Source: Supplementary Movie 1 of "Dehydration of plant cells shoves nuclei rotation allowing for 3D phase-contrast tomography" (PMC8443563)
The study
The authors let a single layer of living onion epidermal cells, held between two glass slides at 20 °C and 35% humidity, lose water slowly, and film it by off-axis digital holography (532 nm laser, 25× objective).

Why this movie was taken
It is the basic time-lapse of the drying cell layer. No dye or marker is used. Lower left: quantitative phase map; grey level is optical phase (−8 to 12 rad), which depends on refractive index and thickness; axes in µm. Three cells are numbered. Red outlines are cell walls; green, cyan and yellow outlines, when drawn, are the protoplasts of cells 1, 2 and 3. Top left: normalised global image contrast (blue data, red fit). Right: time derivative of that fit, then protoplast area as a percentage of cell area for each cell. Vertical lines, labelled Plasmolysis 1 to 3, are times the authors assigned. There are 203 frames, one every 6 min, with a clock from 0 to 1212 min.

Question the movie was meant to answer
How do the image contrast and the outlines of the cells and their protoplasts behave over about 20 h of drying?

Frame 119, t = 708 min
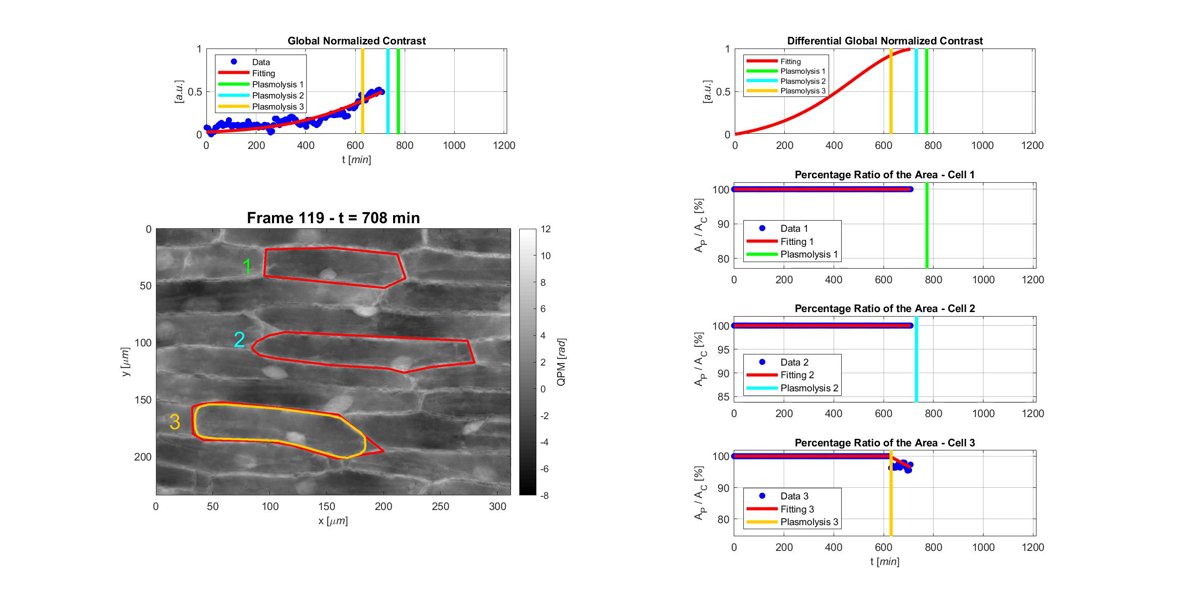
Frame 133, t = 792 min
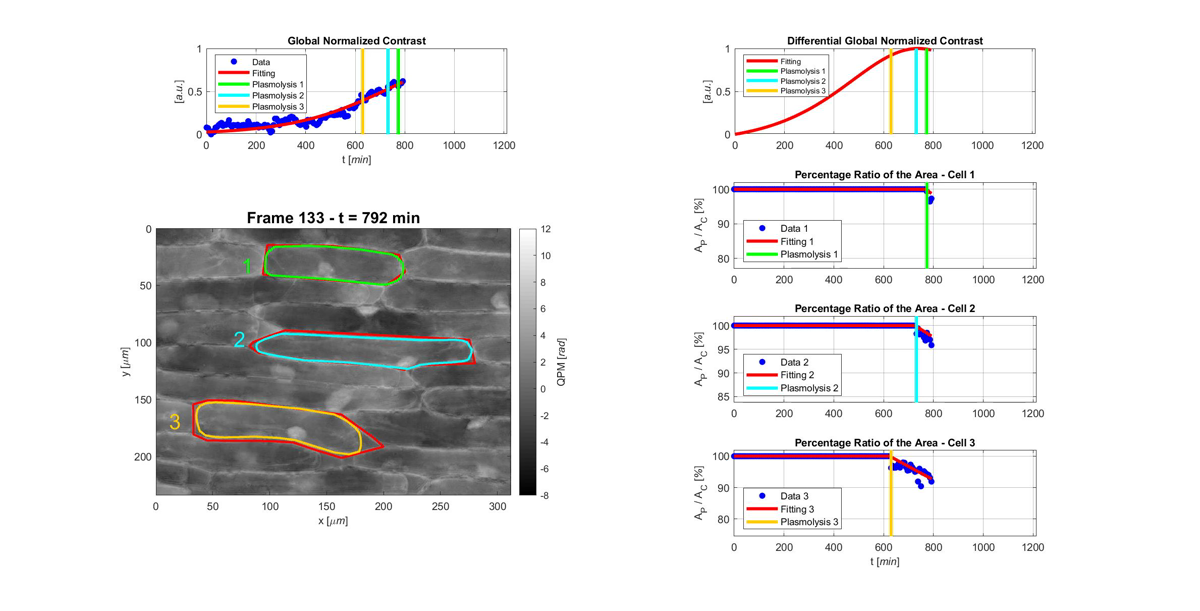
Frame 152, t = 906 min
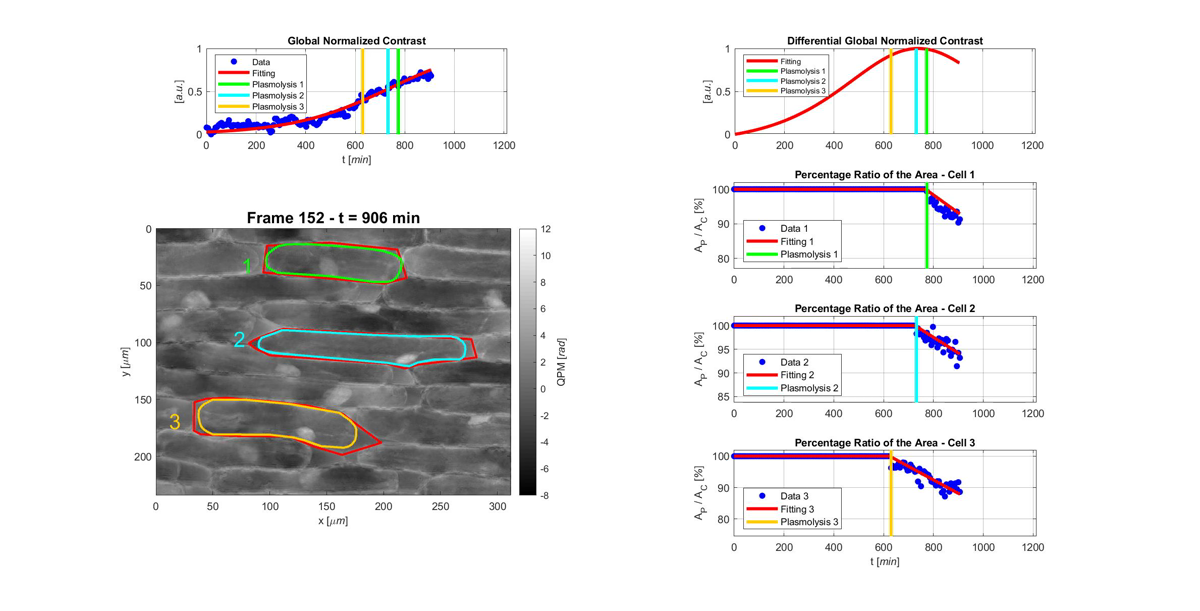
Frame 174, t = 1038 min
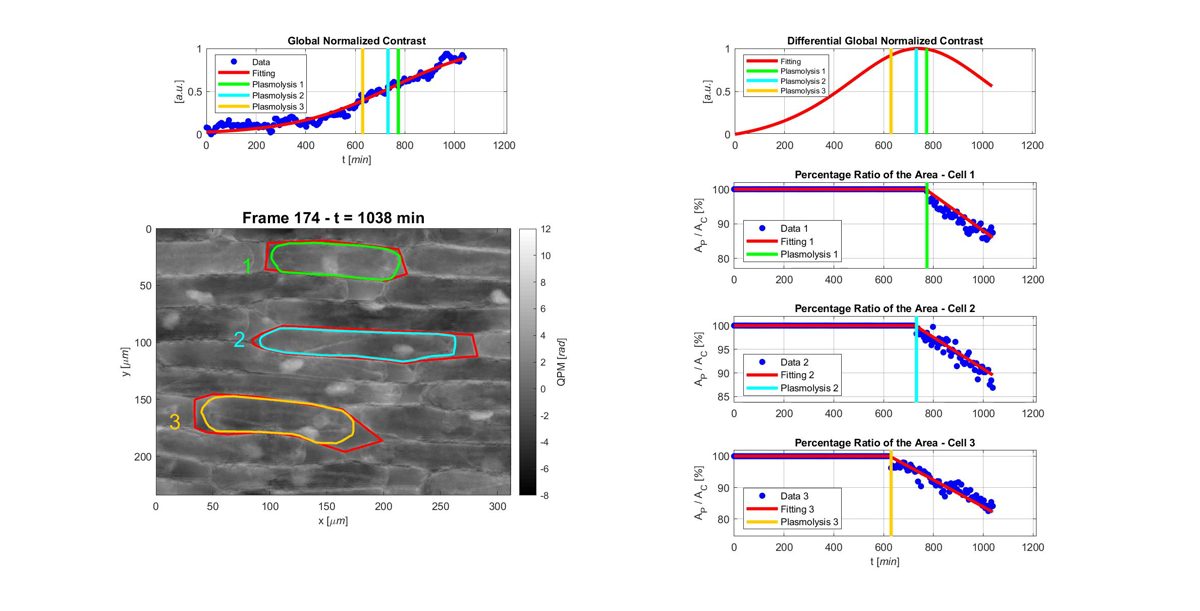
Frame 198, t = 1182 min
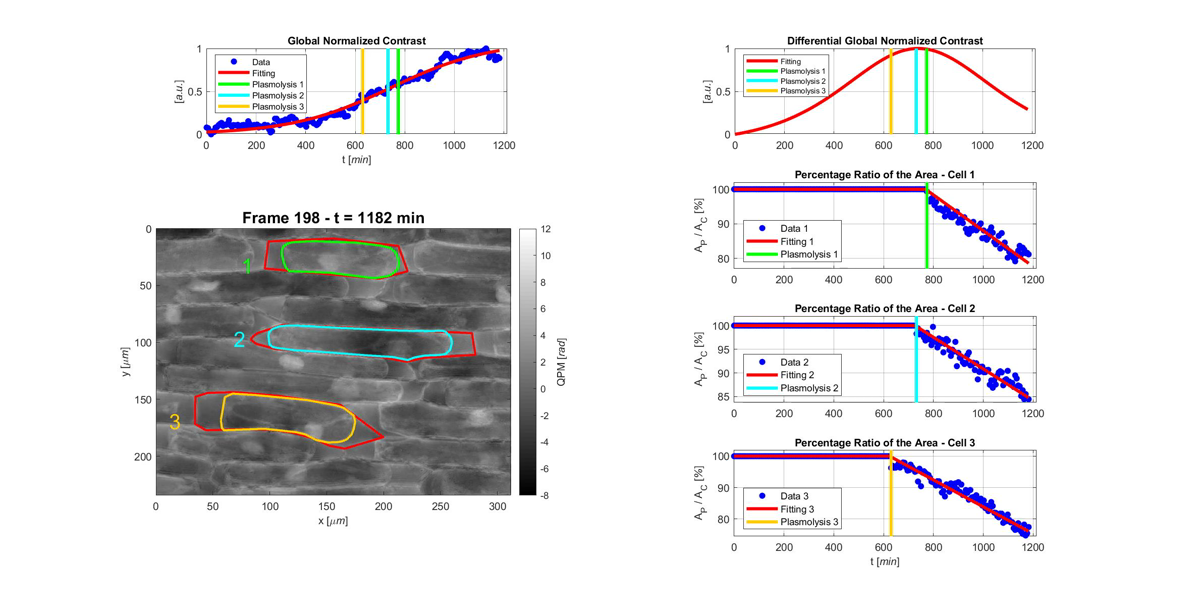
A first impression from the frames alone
Drying without added osmoticum gives plasmolysis rather than wall collapse, so something fills the gaps: possibly concentrated exudate. Protoplasts fall to about 75–85% of wall area while walls largely keep their outlines, and the vacated spaces have a phase near that of the sap. It is established that plasmolysis needs a medium that crosses the wall, and that tissue drying in air often shrinks wall and protoplast together because wall pores hold water under tension. No osmoticum is described. Sap released by cells torn during peeling, trapped between the slides and concentrated by evaporation, could act as the plasmolysing solution; the film would then be the active partner, and its thinning or concentration could also explain why contrast rises before detachment. Air or vapour in the gaps seems unlikely from the phase, but phase mixes index and depth.

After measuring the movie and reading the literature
Drying onion cells shrink inside liquid-filled walls
When one onion skin layer dried slowly between glass slides, the living part of three out of three outlined cells pulled back from walls that kept their sideways outline, leaving spaces that look liquid rather than air, but what that liquid is and whether it causes the shrinkage were not tested.

The experiments that would show what fills the gaps and what causes the retraction cannot be done with this movie; the cause is untested. What follows is what can be seen.

Plant cells losing water can shrink in two ways. If liquid crosses the wall and fills the space, the protoplast pulls away (plasmolysis); if not, wall and protoplast collapse together (cytorrhysis). A review draws this line by osmoticum size. The reader asked why a drying peel plasmolyses with no osmoticum described.

The observation holds in 3 of 3 outlined cells and in 8 gaps boxed in unlabelled cells of the same peel. The paper plots final areas of about 75-85% of the wall area. Drawn wall areas change by only -2.5 to +3%. Correlation of undrawn walls puts lateral change within about 4%, but it is moderate and step-dependent.

The gaps resemble the protoplast loosely. Twelve pairs average +0.3 +/- 1.6 rad, 7 positive and 5 negative, against +0.9 +/- 1.3 rad for the same boxes before detachment. Several values run the other way: one gap at -3.6 rad, and the right gap of cell 3 darker by 1.4-1.6 rad soon after opening. With sap index 1.368, air would cost 4.35 rad per micrometre, so thick air gaps are very unlikely. Pure water over 8 um would cost about 3 rad, so dilute liquid is not excluded. Liquid in the gaps is well supported by inference; solute-rich liquid is plausible; torn-cell exudate is one of several sources.

The contrast 'plasmolysis rather than wall collapse' is weakened. Fig. 3b shows all three tracked nuclei falling from about 20-27 to 8-12 um above the lower surface, and the authors model height loss before plasmolysis. Two-dimensional outlines cannot exclude collapse in depth, although nuclei also move within cells.

The source paper reports the plasmolysis, says the wall keeps its shape, and says no hypertonic bath was used. I found nothing on gap content. Plasmolysis under drying has precedents: signs in epidermis of 2 of 6 drought-stressed shrubs and rapidly dried algae. None of the paper's other movies is an independent series reaching plasmolysis, so this is one peel.

Verdict: a real, mostly ordinary event, with one open question. Rinsed peels, films of known solute and a wall-impermeant dye would answer it.

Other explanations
Not all are exclusive. 
1) Partial collapse in depth along with lateral plasmolysis, about 50%. For: 3 of 3 tracked nuclei descend about 10-15 um, and the authors' simulation lowers the cell before plasmolysis. Against: nuclei move within cells; wall depth is unmeasured. It weakens 'rather than wall collapse'. 
2) Unreported mounting water or adherent scale fluid as the liquid, about 35%. For: no mounting detail given. Against: none measured; not separable from exudate here. 
3) Solutes leaking from the same living cells, about 15%. Against wholesale lysis: nuclei and texture persist to frame 203. 
4) Walls held laterally by adhesion to glass or neighbours, about 25% as a contribution. Consistent with held outlines; untested. 
5) Air or vapour, about 5%. Against: 8 um of air would be about -35 rad. For: flattened, unwrapped, depth-blind phase could hide a very thin space. 
6) Drawing artefact, under 3%: unlabelled cells show the same.

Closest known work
Nearest: PMC12131956 (opened, passages): drought-stressed shrub leaves tended to thin rather than plasmolyse, but epidermal cells of 2 of 6 species showed signs of plasmolysis, with no bathing solution; differs in tissue and in having no time-lapse. 
PMC3749462 (opened, passages): rapidly dried Asterochloris algae showed extensive plasmolysis; differs in organism. 
PMC4844282 (opened, passages): review; plasmolysis versus cytorrhysis by whether the osmoticum crosses the wall, onion epidermis a classic case; uses added osmoticum. 
PMC8443563 (opened, source): same event; gap content not discussed. 
PMC9828361, PMC7582304 (abstracts only): freezing cytorrhysis. 
Left as new: only the question of the gap liquid in a drying peel; no paper addressing it turned up in the searches, which match words in titles and abstracts only.

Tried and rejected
Gap-versus-protoplast phase as a solute gauge: failed, because the difference lies inside the spread of the same boxes before detachment. Thick air gaps: rejected by phase size. First registration crashed; replaced by normalised cross-correlation with a positive control, which worked on synthetic shrink but was only moderately stable on real frames. Drawing artefact: rejected from unlabelled cells. Movie 8 as replicate: no detachment in sampled frames. Movies 2-3: simulations, no evidence on gap content.

